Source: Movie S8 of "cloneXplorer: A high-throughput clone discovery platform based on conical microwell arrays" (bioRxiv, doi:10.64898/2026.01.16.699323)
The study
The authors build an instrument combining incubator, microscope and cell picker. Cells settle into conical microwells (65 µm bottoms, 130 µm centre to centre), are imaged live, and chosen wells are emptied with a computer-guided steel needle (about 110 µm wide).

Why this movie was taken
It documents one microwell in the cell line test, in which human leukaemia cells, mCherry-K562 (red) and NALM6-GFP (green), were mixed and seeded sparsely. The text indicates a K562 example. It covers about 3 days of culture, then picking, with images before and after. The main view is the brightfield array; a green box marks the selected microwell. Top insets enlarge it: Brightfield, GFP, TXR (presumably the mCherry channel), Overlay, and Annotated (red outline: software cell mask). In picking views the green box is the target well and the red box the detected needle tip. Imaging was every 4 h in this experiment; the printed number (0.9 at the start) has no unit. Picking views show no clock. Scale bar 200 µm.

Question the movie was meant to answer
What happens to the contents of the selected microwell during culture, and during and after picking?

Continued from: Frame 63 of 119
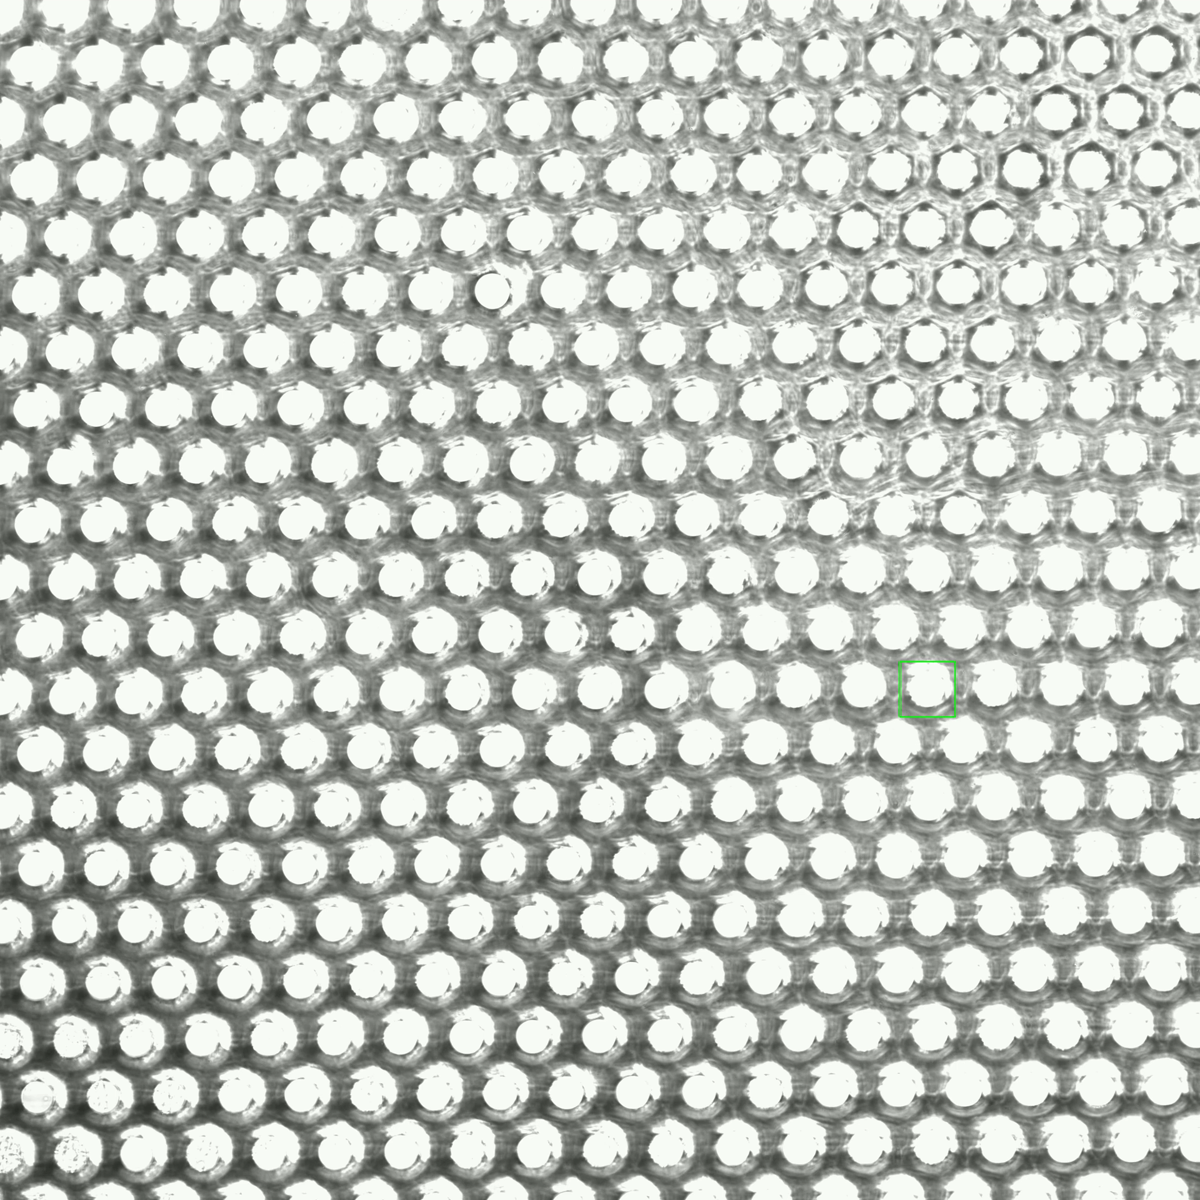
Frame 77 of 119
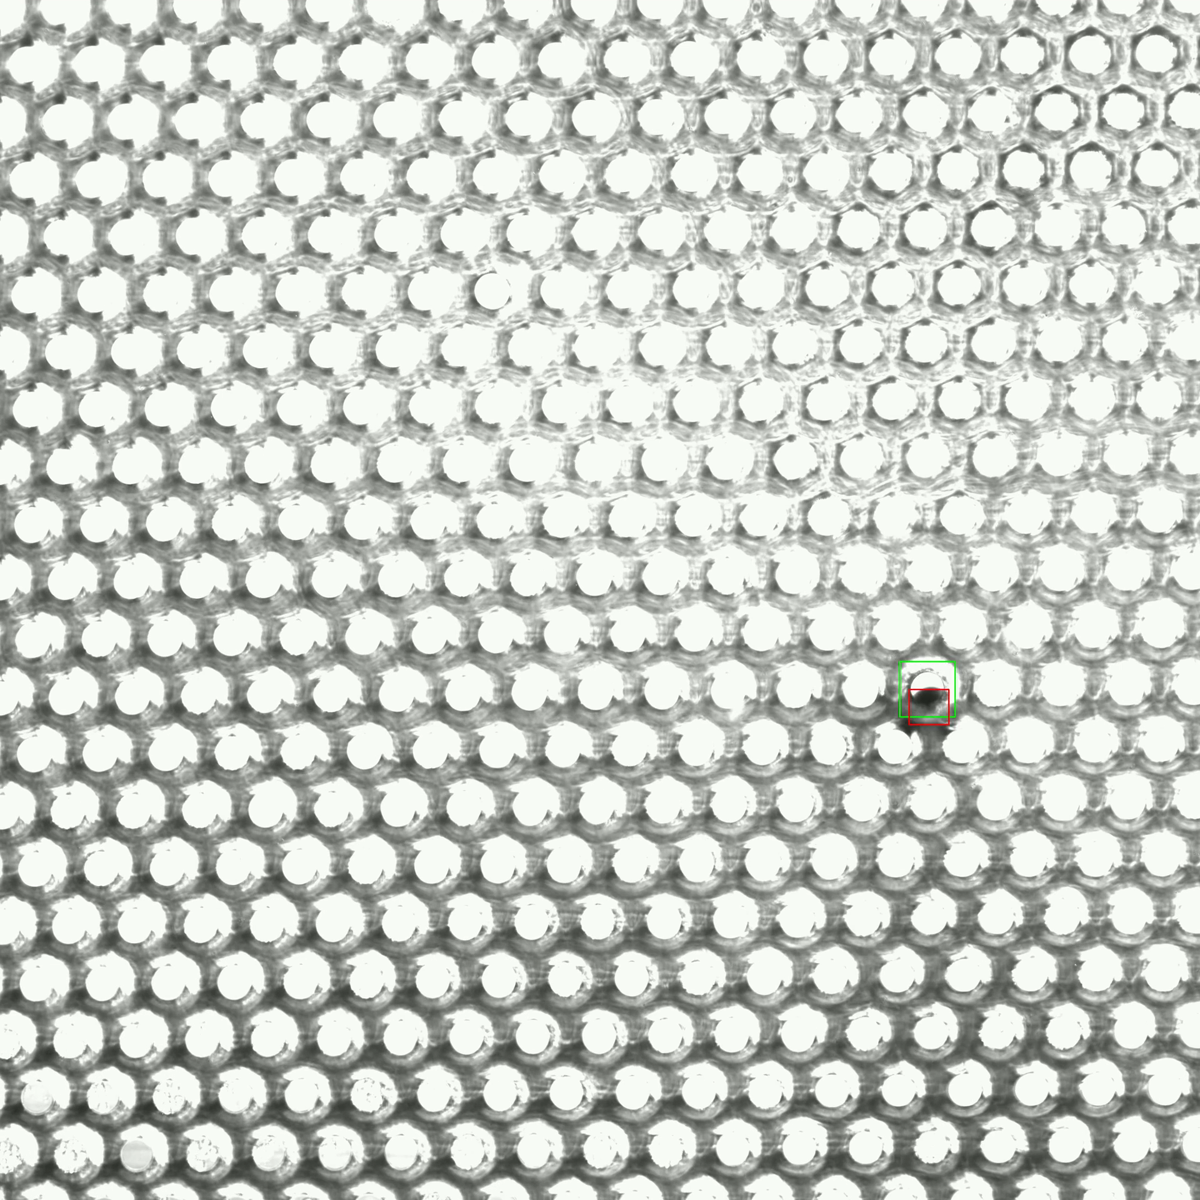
The clone has now met the needle, and its cells were probably drawn up during a brief seating of the tip, though saturated light means the movie does not show them leaving. The tip was detected roughly five wells away and moved over the target. As its shadow first cut the glare, fine granular bodies appeared inside the target well, and then a ragged, dark clump sat on its floor; both are probably the clone, briefly made visible. Next a sharp, round shadow about 100 µm wide, close to the needle's own width, covered the whole well for two frames. It then shrank step by step to a partial shadow with a smooth upper edge, suggesting that the tip is lifting away again. The ragged clump is no longer seen, which fits removal, but the lingering shadow covers the same place and could hide cells.

The round darkness is the needle's silhouette, not dying cells. Because the needle is wider than the 65 µm floor, it probably seals near the sloping walls, leaving flow to lift the loosely settled K562 cells. Shear would be brief, but its effect on viability is unseen here.

Full shadowing did not reach the floors of neighbouring wells, so alignment was good and the adjacent walls look intact. Saturated interiors still hide whether neighbouring cells, including nearby NALM6, were disturbed or whether any of the clone remains.

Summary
Sloping walls probably keep each non-adherent leukaemia cell and its daughters together, so a colony can be traced to its founder. The selected well held one cell at 0.9 and 2.4, two at 3.9 and four by 23.1. It stayed at four through 32.7, probably in interphase, then divided partly out of step: five at 37.5 and 42.3, eight at 47.1 and 51.9, and nine at 56.8, beside one small body without mCherry that is probably debris. That is a little over three doublings. The clock is very probably in hours: the same study's movie of one K562 cell, described as lasting 56 hours, ends at 56.0 with the same 4.8 steps, although the stated interval is 4 h. That cell also went from one to two, four and eight over a similar time.

The cells carried weak mCherry and no detectable GFP, supporting an mCherry-K562 clone. The pre-pick mCherry view shows about twelve spots, so the clone probably kept growing after the last culture image. The needle then aligned with the well, shadowed it fully and lifted. Afterwards the selected well is empty in brightfield and has lost its mCherry signal, while its occupied neighbours still hold their cells.

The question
The movie answers this well for the well itself. Frames 8 to 27 show one founder becoming nine cells, and no well that was empty at the start was seen to fill, which argues against cells drifting in. Frames 35 and 49 give the GFP-negative, mCherry-positive identity before picking. Frames 63 to 77 show the needle reaching and covering the well. A granular clump glimpsed there just before seating is probably the clone, but saturated light hides the moment of removal. The checks after picking decide the outcome. At frames 85 to 91 the well floor is clear. At frames 99 to 105 it is still GFP-negative, so no visible NALM6 cell has entered. At frames 113 to 119 its mCherry spots are gone, with the signal back at background. The six adjacent wells look nearly the same in both fluorescent channels before and after, including the three with GFP-positive cells and the one holding both lines, so picking was selective at one well spacing. The movie does not show the picked cells at their destination, so recovery, purity and survival remain open.

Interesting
Sister lineages lost synchrony by the third round: one divided by 37.5, when the other three had not. In another leukaemia line, MOLM-13, cycles averaged 19.7 ± 2.6 h and sisters were strongly correlated (PMC6303304), so the staggering here may mostly separate cousins. The spread is clear, its cause is not. Imaging every 10 to 15 minutes with a FUCCI cell-cycle reporter and tracked lineages would test this.

mCherry was fairly even within this clone but far brighter in some other wells. Reporter integration site, copy number or silencing could set a heritable level. I am moderately sure of the pattern. Regrowing dim and bright clones, then measuring flow cytometry and copy number, would separate these.

Founders differed greatly in outcome. By 56.8 some wells were crowded while others had barely grown, and one small single cell shrank without dividing. Appearance alone was a poor guide to fate: a ragged single cell diagonally beside the clone, which might have been taken for dying, rounded up and later divided. Differences in cell line, founder number or damage at seeding could contribute, as could loss of survival signals in isolation. The variation is clear, the cause a guess. Scoring single-founder wells by line, with a viability dye and with or without conditioned medium, would test it.

